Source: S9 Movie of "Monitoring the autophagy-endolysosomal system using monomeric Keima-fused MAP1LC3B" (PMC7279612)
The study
The authors made transgenic mice expressing LC3B, a protein found on autophagosome membranes, fused to the pH-sensitive fluorescent protein mKeima. They test it as a reporter of the autophagy-endolysosomal system in mice and in cultured mouse embryonic fibroblasts (MEFs).

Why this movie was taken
It is a high-resolution (Airyscan confocal, live) close-up of mKeima-LC3B-positive vesicles in MEFs, while the medium is repeatedly switched between DMEM (nutrient-rich) and EBSS (starvation), starting with DMEM to EBSS, stated as every 80 s. Single merged panel: green is mKeima excited at 458 nm (neutral pH), red is mKeima excited at 561 nm (acidic pH); overlap looks yellow. The caption states one image every 300 ms, but the printed clock runs from 0 to 2 min 15.6 s over 311 frames, about 0.44 s per frame. The exact switch times are not labelled in the two frames seen. Scale bar 0.5 µm.

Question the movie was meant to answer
Does the balance of neutral and acidic signal in individual vesicles depend on the medium, and if so how fast, and where in the vesicle?

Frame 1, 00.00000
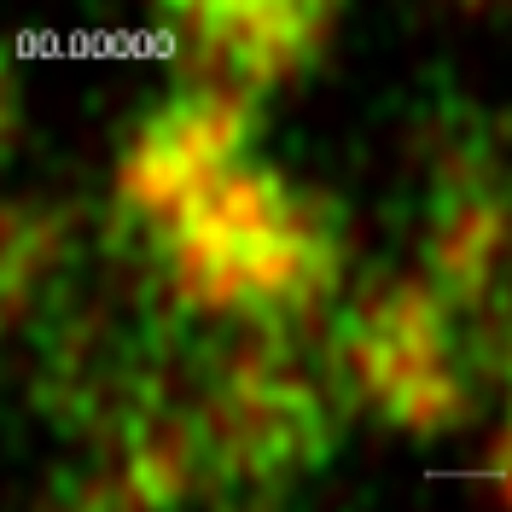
The mKeima-LC3B in this fibroblast reports both where LC3B is and how acidic its surroundings are. In the general pathway, cytosolic LC3B is attached to lipid on both faces of forming autophagosomes. These fuse with endosomes and lysosomes, whose V-ATPase pumps protons inward. LC3B on the inner face then meets acid, while any left on the outer face stays in neutral cytosol. mKeima resists lysosomal proteases and its pH response is reversible, so it can follow changes in both directions.

Starvation in EBSS removes amino acids, which silences mTORC1 and promotes autophagy. Building new autophagosomes takes minutes, so a response within seconds of a medium switch would more likely reflect proton balance in existing vesicles, or a direct effect of the medium on pH.

At the start, presumably in DMEM, the vesicles are in a mixed state. The large central structure, over 1 µm long, carries strong neutral and acidic signals together, with acid-dominated patches beside neutral ones, several toward its edge. The smaller neighbour in the close-up is similarly patchy but weaker. This suggests partly acidified autolysosomes or a cluster of vesicles at different stages, although patches this small approach the resolution limit. The surrounding weak, mainly neutral signal probably includes cytosolic LC3B.

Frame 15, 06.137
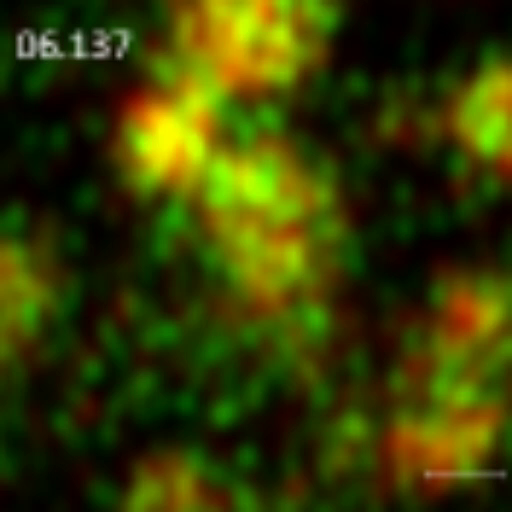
The vesicles are moving and jostling without a lasting shift in acidity. The central structure now resolves into at least two bodies: a compact one with strong neutral and acidic signals, and a larger, weaker one. They separate, press together again and part within about six seconds, which favours the vesicle-cluster reading over a single autolysosome. This looks like transient contact; nothing shows that they fused or exchanged contents. Neighbouring vesicles also shift by a few tenths of a micrometre, probably through microtubule motors, tethers and cytoplasmic agitation.

The larger body has dimmed in both mKeima signals. A pH change should push the two in opposite directions, so movement out of focus is more likely. Its side facing the compact body often looks more neutral, but patches rearrange from frame to frame, so stable pH subdomains are not established. These seconds also appear at the end of the paper's nutrient-rich recording, so this is the DMEM baseline, and later responses must exceed this fluctuation.

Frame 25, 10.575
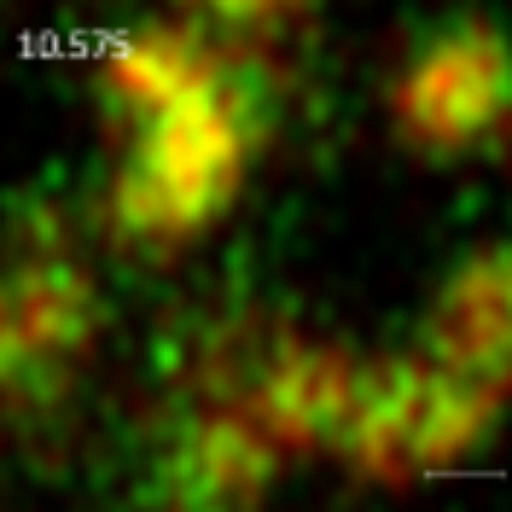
The two central vesicles have come back into contact and now stay close as they shift and turn together, suggesting a tether or shared motor drive more than chance collision. From about 7.5 s their boundary is hard to trace, and by 10.6 s they form one elongated structure with an acid-leaning tip. That fits docking, or overlap in depth; with no visible mixing of contents, fusion remains unproven.

The larger body has regained strength in both mKeima signals, supporting the earlier guess that it had moved out of focus. A weaker, acid-leaning vesicle has come into view below the pair, within a second or so. This is too fast for a new autophagosome to form, so it probably moved into the focal plane.

The vesicle toward the right has moved farther into view, but its acid-dominated patch changes sides between frames, again arguing against a fixed acidic subdomain. Overall, acidity shows no consistent shift, and transport dominates.

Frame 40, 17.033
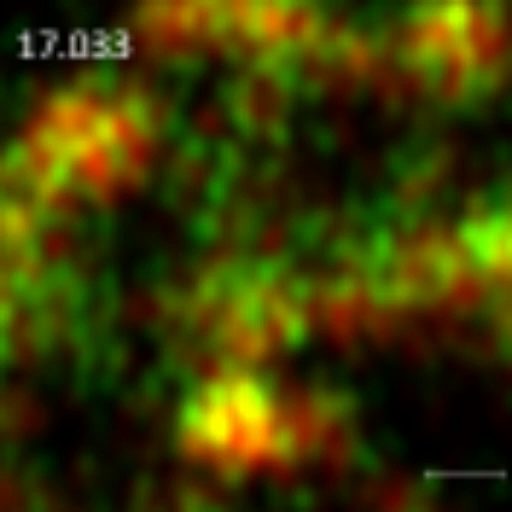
The two central vesicles come apart, so their contact was again temporary and they had not fused. By 12.8 s the lower body is drawing away from the upper one, and a clear gap separates them by 14.9 s. Opposing motors or loss of a tether could do this; the close pairing noted earlier therefore did not last.

As they part, the lower body briefly shows an acid-leaning centre inside a more neutral rim, as expected if acid lumen is enclosed by LC3B facing cytosol, though this is near the resolution limit. The body then leans neutral for about two seconds while its acidic signal weakens, but its neighbours show no sustained common shift.

Between 16.1 and 17.0 s the whole group jumps upward together by about 0.5 µm. Such a shared step points to displacement of the cell or dish. The paper's nutrient-rich recording, which includes these seconds, ends at 16.6 s, so removal of the DMEM is a good candidate for the disturbance. At 16.6 s the neutral image lies about 0.24 µm above the acidic one. The two excitations are therefore taken at slightly different moments, and the sudden acidic lower edges on several vesicles are displacement, not acid subdomains.

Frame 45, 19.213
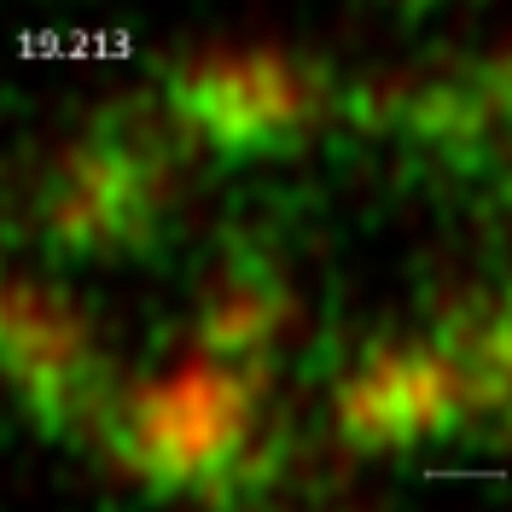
The vesicles keep their mixed acidity while the whole group moves, so nothing here yet looks like a response to starvation. Near 17.5 s the neutral signal almost vanishes from vesicles and cytosol together, then returns by 17.9 s. The acidic signal does not rise to match, and a real acid pulse would have to lower and restore cytosolic pH in under half a second, so brief loss of the 458-nm image is far more likely.

Vesicles on several sides of the group then shift back downward together, by about half a micrometre in total, which points to movement of the cell or stage more than separate motor-driven runs. Handling of the medium could cause it, since the last jump coincided with the end of the nutrient-rich recording. By 19.2 s several have acid-dominated edges on the side opposite to that at 16.6 s. This reversal goes with the reversed motion and strengthens the view that displacement between the two excitations creates these apparent domains.

The lowest vesicle blurs out, and an acid-leaning body lies there at 19.2 s. It may be the same vesicle refocused or a neighbour, so new proton pumping cannot be inferred. A vesicle beside it, by contrast, retains both mKeima signals from about 17.9 s.

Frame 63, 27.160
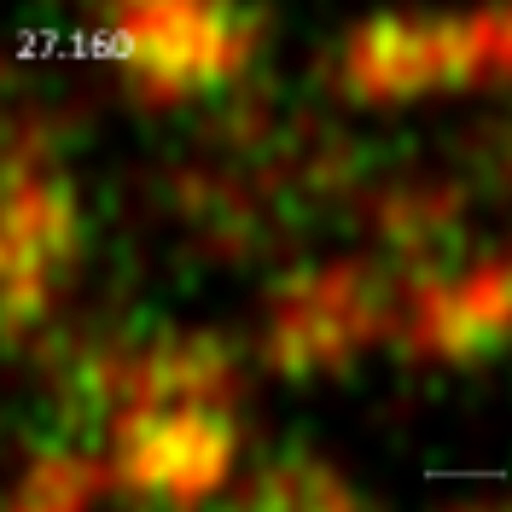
Most vesicles turn acid-rich together between 26.3 and 27.2 s, the first common shift in this movie and a strong candidate for a real change in proton balance. Before it, the upper-left body gathers from a diffuse, neutral-leaning patch at 20.5 s into a compact vesicle at 23.2 s, probably by coming into focus, and both signals stay balanced overall. An acid-dominated frame at 25.8 s is only a flicker: the whole group is moving upward, the neutral image is displaced from the acidic one by about 0.3 µm, and the vesicles are mixed again at 26.3 s.

The shift that follows holds. From 26.3 to 27.2 s acidic signal rises by about half while neutral signal falls, and overall the ratio of neutral to acidic signal drops from about 1.2 to 0.7, below anything in the DMEM-only recording. Defocus would move both signals the same way. In the paper's whole-cell recording with the same medium switches, a similar acid shift follows EBSS, some seconds after the first disturbance of the cells. EBSS arrival is therefore the best explanation here, about ten seconds after the jump near 17 s.

Existing compartments could change pH this fast; new autophagosomes could not form. Acidic signal also rises in the weak haze between vesicles, so the cytosol may be acidifying too, or out-of-focus vesicles may contribute.

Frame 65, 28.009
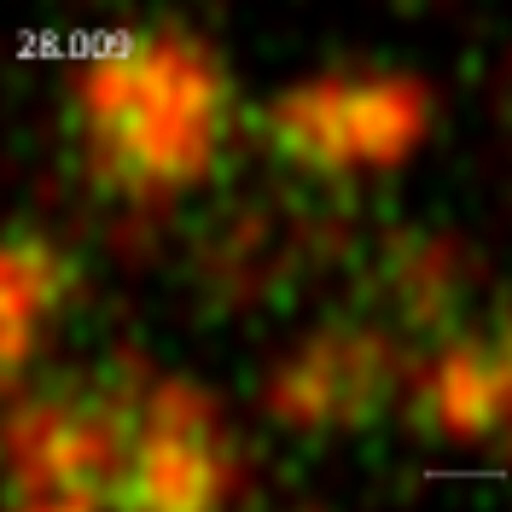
The acid shift has held for just over a second and now extends to most of the strong vesicles, which supports real acidification. Acidic signal in the vesicles stays high while neutral signal remains below its level before the shift. This opposite movement fits a fall in pH better than simple defocus, which should dim both signals. Neutral cytosolic speckles persist, arguing against loss of the 458-nm image. A change from DMEM to EBSS is probably the trigger. V-ATPase pumping, a smaller proton leak or a direct effect of the new medium on cytosolic pH could all contribute.

The response is uneven: the weaker vesicle near the right stays mixed, and the upper-left body keeps a small neutral spot, perhaps cytosol-facing LC3B or an adjoining vesicle.

The whole group has meanwhile reversed its upward drift, moving down by about 0.4 µm in under a second. Such coordinated travel points to cell or stage movement, plausibly as the medium is added, so the neutral fringe below the upper-right body need not be a subdomain.

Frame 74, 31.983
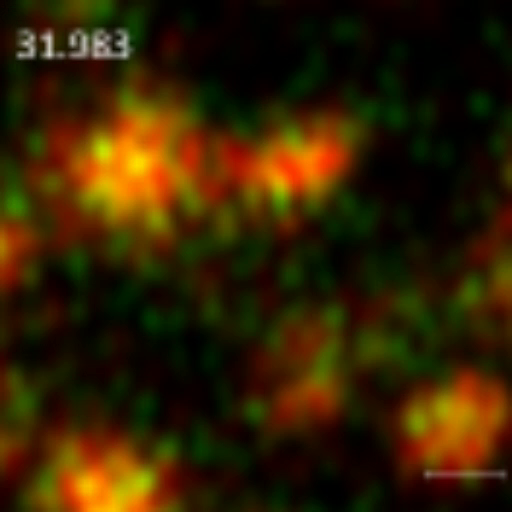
The vesicles hold their acid shift and deepen it slightly, so this is a sustained change, not one of the earlier flickers. Overall, neutral signal stays at about 0.55 to 0.65 of acidic signal throughout these four seconds, and within the vesicles it is lowest near 30 s. Individual bodies still fluctuate: neutral mKeima signal returns briefly to the upper-left and upper-right bodies and the lower-right vesicle around 28.9 s, and the upper-left body looks more mixed at 31–32 s. Motion, focus and noise can explain these short swings, while the common level fits a new balance between V-ATPase pumping, proton leak and cytosolic pH, probably set by EBSS.

The strongest acid patch in the upper-right body moves from its left end at 29.8 s to its right side at 30.7 s, while the body tilts. Rotation or movement between excitations fits better than proton barriers inside one lumen.

The two upper bodies draw about 0.2 to 0.3 µm closer, and weak acid-leaning signal links them at 32.0 s. Docking, a small vesicle between them or overlap in depth could produce this. They remain distinguishable, so fusion is not shown.

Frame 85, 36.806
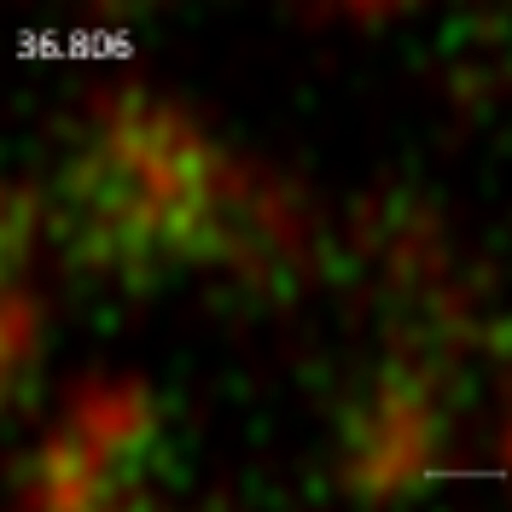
The upper vesicles largely leave the focal plane, while the vesicles still in view remain acid-rich. Both bodies stay strong and acid-leaning until 34.2 s. The upper-left body then becomes diffuse and more neutral by 35.0 s, and the upper-right one follows by 35.9 s. Proton leak outrunning V-ATPase pumping could lower the acidic signal this way, but it should also raise neutral mKeima signal. Instead the neutral signal also falls or breaks into speckles, and the weak signal around the vesicles fades in both excitations, so defocus is more likely. The lower-left vesicles remain acid-rich though weaker, and acidic signal still exceeds neutral overall, which argues against cell-wide alkalinization.

The acid-leaning link between the upper bodies is thin or absent by 33.7 s, so it was probably transient contact or overlap, not fusion.

Toward the lower right, the earlier vesicle weakens, and an acid-leaning body is clear at 35.9 s but weak again by 36.8 s. This quick turnover fits movement through the focal plane. The acid-rich state that probably followed EBSS therefore seems to continue, even though single vesicles cannot be followed through it.

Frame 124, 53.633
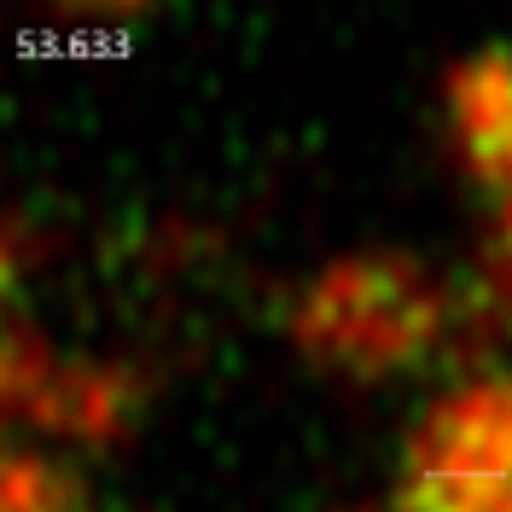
The vesicles stay acid-rich while moving along different paths. A body regains focus in the upper-left region by 37.6 s, probably the one that faded there, and stays mixed until about 40 s. By 42 s its acidic signal has nearly doubled while its neutral signal has risen little, so refocusing alone does not explain the change; a further fall in pH, or overlap with a more acidic vesicle, could. It travels about 1.7 µm rightward from 40.1 to 44.5 s, about 0.4 µm/s, while the strong lower-left body shifts slightly left. Whole-cell or stage drift cannot explain these diverging paths alone; transport by microtubule motors is a good candidate, although brief losses of focus make identities uncertain.

A strong upper body, perhaps the same one, keeps an acid-rich signal until it begins leaving at the right edge by 53.6 s, with neutral spots changing place. A lower-right body meanwhile gains acidic signal between 47.9 and 50.6 s, but its neutral signal rises too, so focus is likelier than proton pumping.

Neutral signal remains only about 0.5 to 0.75 of acidic signal. Bleaching of neutral mKeima is an unlikely cause, because two minutes of imaging in DMEM produced no such drift. A steady state in EBSS fits, and no new common shift marks another switch.

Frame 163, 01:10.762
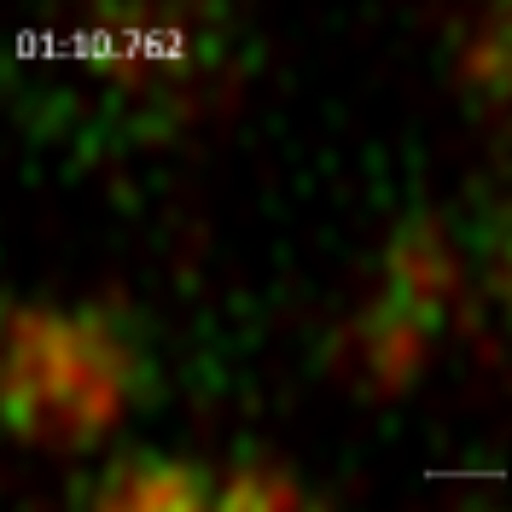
The vesicles remain acid-leaning overall, but less strongly: the ratio of neutral to acidic signal recovers gradually from about 0.55 to about 0.75 between 52 and 60 s. Cells can restore cytosolic pH after an acid load by exporting protons, so partial adaptation to EBSS is possible, but vesicle turnover could also change the average.

The middle-right body disperses into weak signal by 56.7 s, while the lower-right one stays strong. By 58–59 s an acid-rich body has appeared about 1.2 µm above that site, while mixed signal from a lower body is still visible at the right edge. The upper one is therefore more likely a neighbour entering focus than the same vesicle transported there.

This body then shifts leftward and becomes more mixed by 62.0–65.0 s. Its neutral mKeima signal rises while acidic signal remains strong, so a change of focus or added overlapping vesicles fits better than proton leak alone.

By 68.1 s the body has left and both signals are low. A small mixed vesicle below it largely fades by 70.8 s, while mixed vesicles appear at the lower left and bottom. This turnover prevents comparing the same vesicles, and no abrupt common pH shift identifies a medium change.

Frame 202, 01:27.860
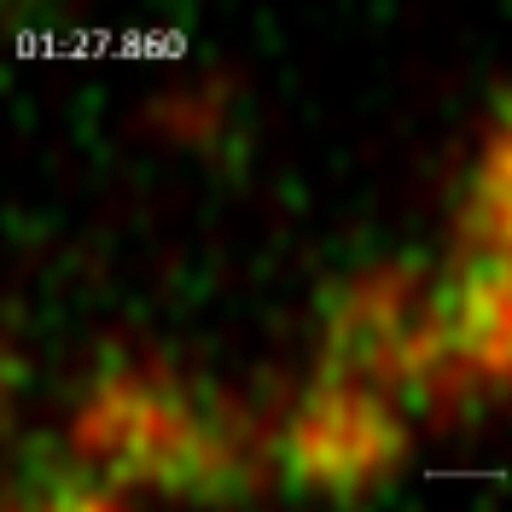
The vesicles show no sustained change in acidity, as expected if they are still in the EBSS that probably arrived near 26 s. Overall, neutral signal stays close to three-quarters of acidic signal throughout. The lower-left body fluctuates most: it leans neutral at 76.4 s, then turns acid-rich by 79.5 s, and the small lower-right body also leans more acidic. Faster V-ATPase pumping or reduced proton leak could do this in seconds, but both signals are mixed again in the lower-left body by 82–85 s, while a body entering at the right stays mixed. A swing in single vesicles without a common shift is better explained by focus, overlap or noise.

Vesicle arrivals are the clearer change. The small lower-right body disappears by 82.1 s, and a larger one, strong in both mKeima signals, occupies that area at 84.8 s. It probably moved in from the right or from another focal plane; new autophagosomes take minutes to form. By 87.9 s weaker mixed signal bridges the right-hand bodies, consistent with clustering or overlap, not demonstrated fusion.

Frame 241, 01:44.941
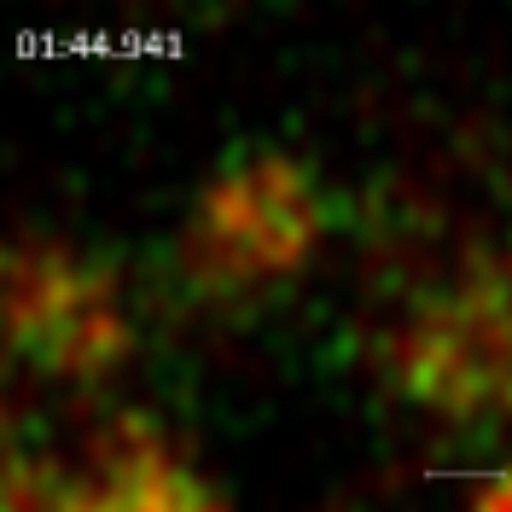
The vesicles respond individually, and the modest overall acid lean holds steady, with no common change in acidity. The weak middle-right body becomes strong and acid-rich by 93.5 s, while a body near the bottom remains mixed at 90.9 s and then weakens. Both mKeima signals in the right-hand body have faded by 99.2 s, which fits loss of focus better than proton leak. If EBSS arrived near 26 s, the compartments have now settled at a roughly constant balance of pumping and leak for over half a minute.

An upper-central body then appears, neutral-leaning at 99.2 s, acid-rich at 102.3 s and still somewhat acid-leaning at 104.9 s. V-ATPase pumping could acidify an existing compartment this quickly, but its acidic signal rises as it comes into view, and a body at the right becomes weaker and more neutral between 102.3 and 104.9 s.

At 96.2 s the right-hand body briefly shows an acidic centre within a mixed rim, and another has an acidic core beside neutral spots at 102.3 s. This fits acidic lumen bordered by cytosol-facing LC3B, but the rim is patchy and does not persist.

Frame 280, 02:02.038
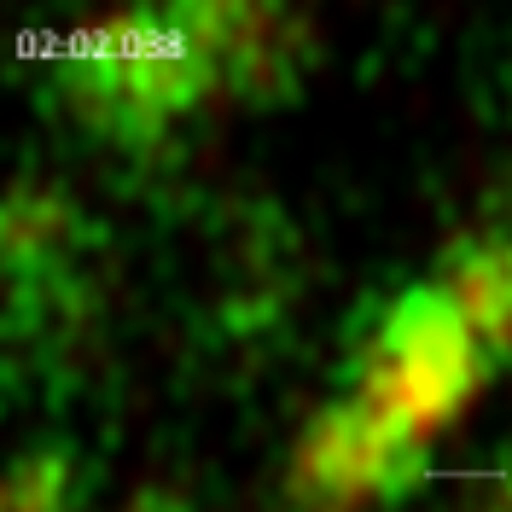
The vesicles switch abruptly from acid-rich to neutral-leaning, the largest and fastest common change in the movie, and a return to DMEM is the best explanation. First, at 105.4–106.3 s, the whole group lurches by a few tenths of a micrometre, both mKeima signals briefly surge and the vesicles settle more acid-rich. That resembles the disturbance near 17 s and comes about 88 s after it. The upper-central body and its neighbours then stay acid-rich until 115.0 s.

By 115.9 s, within about one second, neutral signal has roughly doubled and acidic signal roughly halved, in the upper-central body as well as overall. The neutral-to-acidic ratio jumps from about 0.55 to above 2 and holds to 122.0 s. Opposite changes of this size argue against focus. This step comes about 88 s after the acid shift, close to the stated 80-s exchange, and the paper's whole-cell recording makes the same reversal when DMEM returns.

Building autophagosomes is too slow for this, and so probably is a nutrient-signalling route through mTORC1. Cytosolic brightening in the neutral signal suggests that cytosolic pH rises too.

Acidity is not abolished: the right-hand bodies are strong in both signals by 119.0 s. At 122.0 s the brightest is neutral on one side and mixed at its lower end, perhaps clustered vesicles or movement between excitations.

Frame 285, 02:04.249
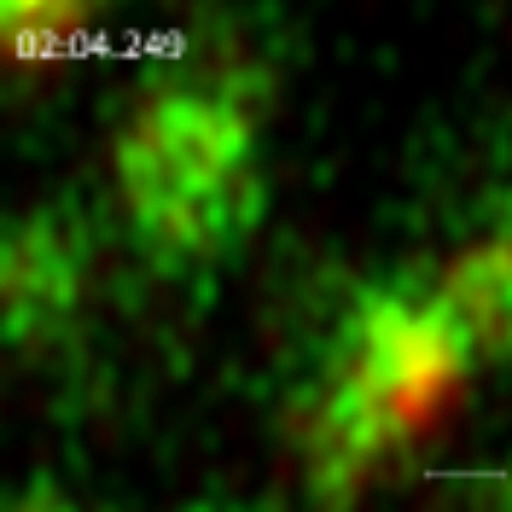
The vesicles keep the neutral lean noted earlier but not uniformly, so the compartments have not all lost their acid. The body entering from the top travels about 0.7 µm down and inward in 2.2 s, roughly 0.3 µm/s, while the strong right-hand body moves much less. Microtubule transport could explain this difference; stage drift alone could not.

By 123.8–124.2 s the travelling body shows a patchy, mainly neutral outline around a weaker interior. This could be LC3B facing cytosol on a limiting membrane, with little acidic mKeima inside, but a cluster of small vesicles or partial defocus would look similar. Its low acidic signal fits raised luminal pH or an immature autophagosome.

The right-hand body carries both signals together until 123.8 s, then within one frame its neutral part lies above an acidic patch. A body entering at the upper left shows the same offset, favouring movement between excitations over sudden acid subdomains.

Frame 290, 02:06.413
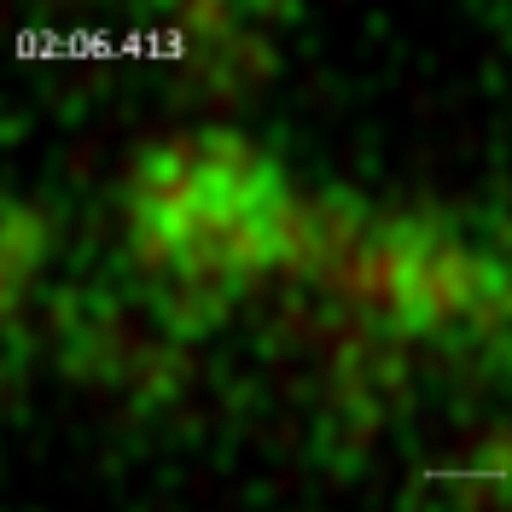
The vesicles keep their neutral lean while converging, but the loss of strong acidic mKeima signal need not mean that lysosomes lost their acid. The right-hand body's lower acid patch shrinks by 124.7 s, leaving a small acid-leaning centre among neutral spots, and is gone by 125.1 s. This supports the earlier view that the offset was movement between excitations. The body's neutral signal then falls too, so defocus explains the fading better than proton leak alone, which should raise it.

As it fades, this body moves about 0.5 µm up and leftward by 125.6 s, near 0.4 µm/s, before it can no longer be told apart from a mixed body that follows from the right. The upper body drifts about 0.4 µm the other way, downward, and stays mostly neutral. These opposed paths cannot come from drift alone; microtubule motors could drive the approach. Weak mixed signal bridges the bodies from 125.6 s, consistent with clustering or docking, but the upper body gains no lasting acidic signal, so fusion with an acidic compartment is not shown.

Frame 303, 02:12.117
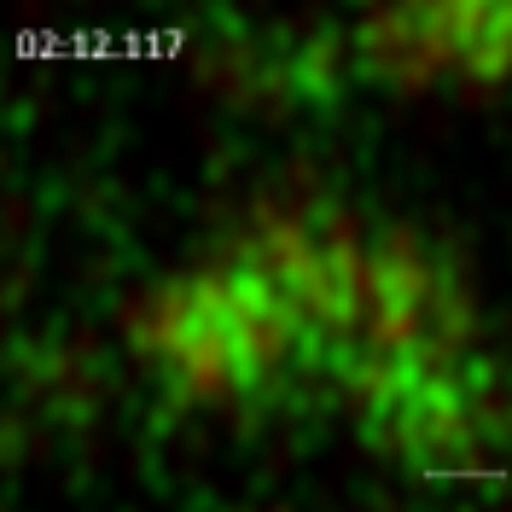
The vesicles keep their neutral lean, now about 16 s old and steady, so it is a lasting state and not a brief swing, but they are not uniformly neutral. The central body brightens in both mKeima signals by 128.2 s and gains small acid-containing patches. Returning focus or added overlapping vesicles explains this better than a pH change, which should move the signals in opposite directions. At 131.2 s it briefly shows an acid-leaning centre among neutral spots, compatible with remaining acidic lumen beside cytosol-facing LC3B, but the pattern is lost by 132.1 s.

From about 128 s this body travels roughly 0.5 µm downward in 3 s, while the lower-right body, visible by 129.5 s, follows no matching path. Microtubule transport is plausible. The body also narrows between 129.5 and 130.3 s, leaving weaker signal on its right, as if clustered vesicles were separating, though defocus could contribute. By 132.1 s weak mixed signal forms an arc toward the right-hand bodies, suggesting clustering, not proven fusion. Another mixed body enters at the upper right. No shift back toward acidity is evident, as expected if DMEM is still in place.

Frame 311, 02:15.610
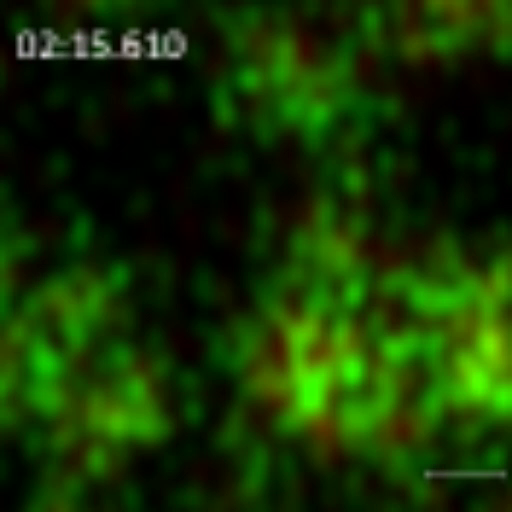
The vesicles keep their neutral lean to the end of the movie, about 20 s after it began. It is stronger than at the start: neutral signal is now about 2.5 times acidic signal, against about 1.1 times in the opening DMEM. If DMEM returned near 115 s, the cells have therefore overshot their first state. The paper's whole-cell recording overshoots in the same way. Exchange of DMEM for fresh DMEM alone produced only a small shift, and not toward neutral, so the cells' acid load in EBSS may matter: proton export raised during that load could carry cytosolic pH past its starting level. This is a guess.

The central body shows acid-leaning patches beneath a mixed arc at 133.4 s, compatible with remaining acidic lumen, but this is gone by 135.2 s. A mainly neutral body enters at the left by 133.4 s and looks two-lobed by 135.2 s, probably clustered vesicles. The central body travels about 0.6 µm rightward, near 0.2 µm/s, while the upper body barely moves, so motor transport fits better than drift alone.

Stable acid subdomains within vesicles remain unproven.

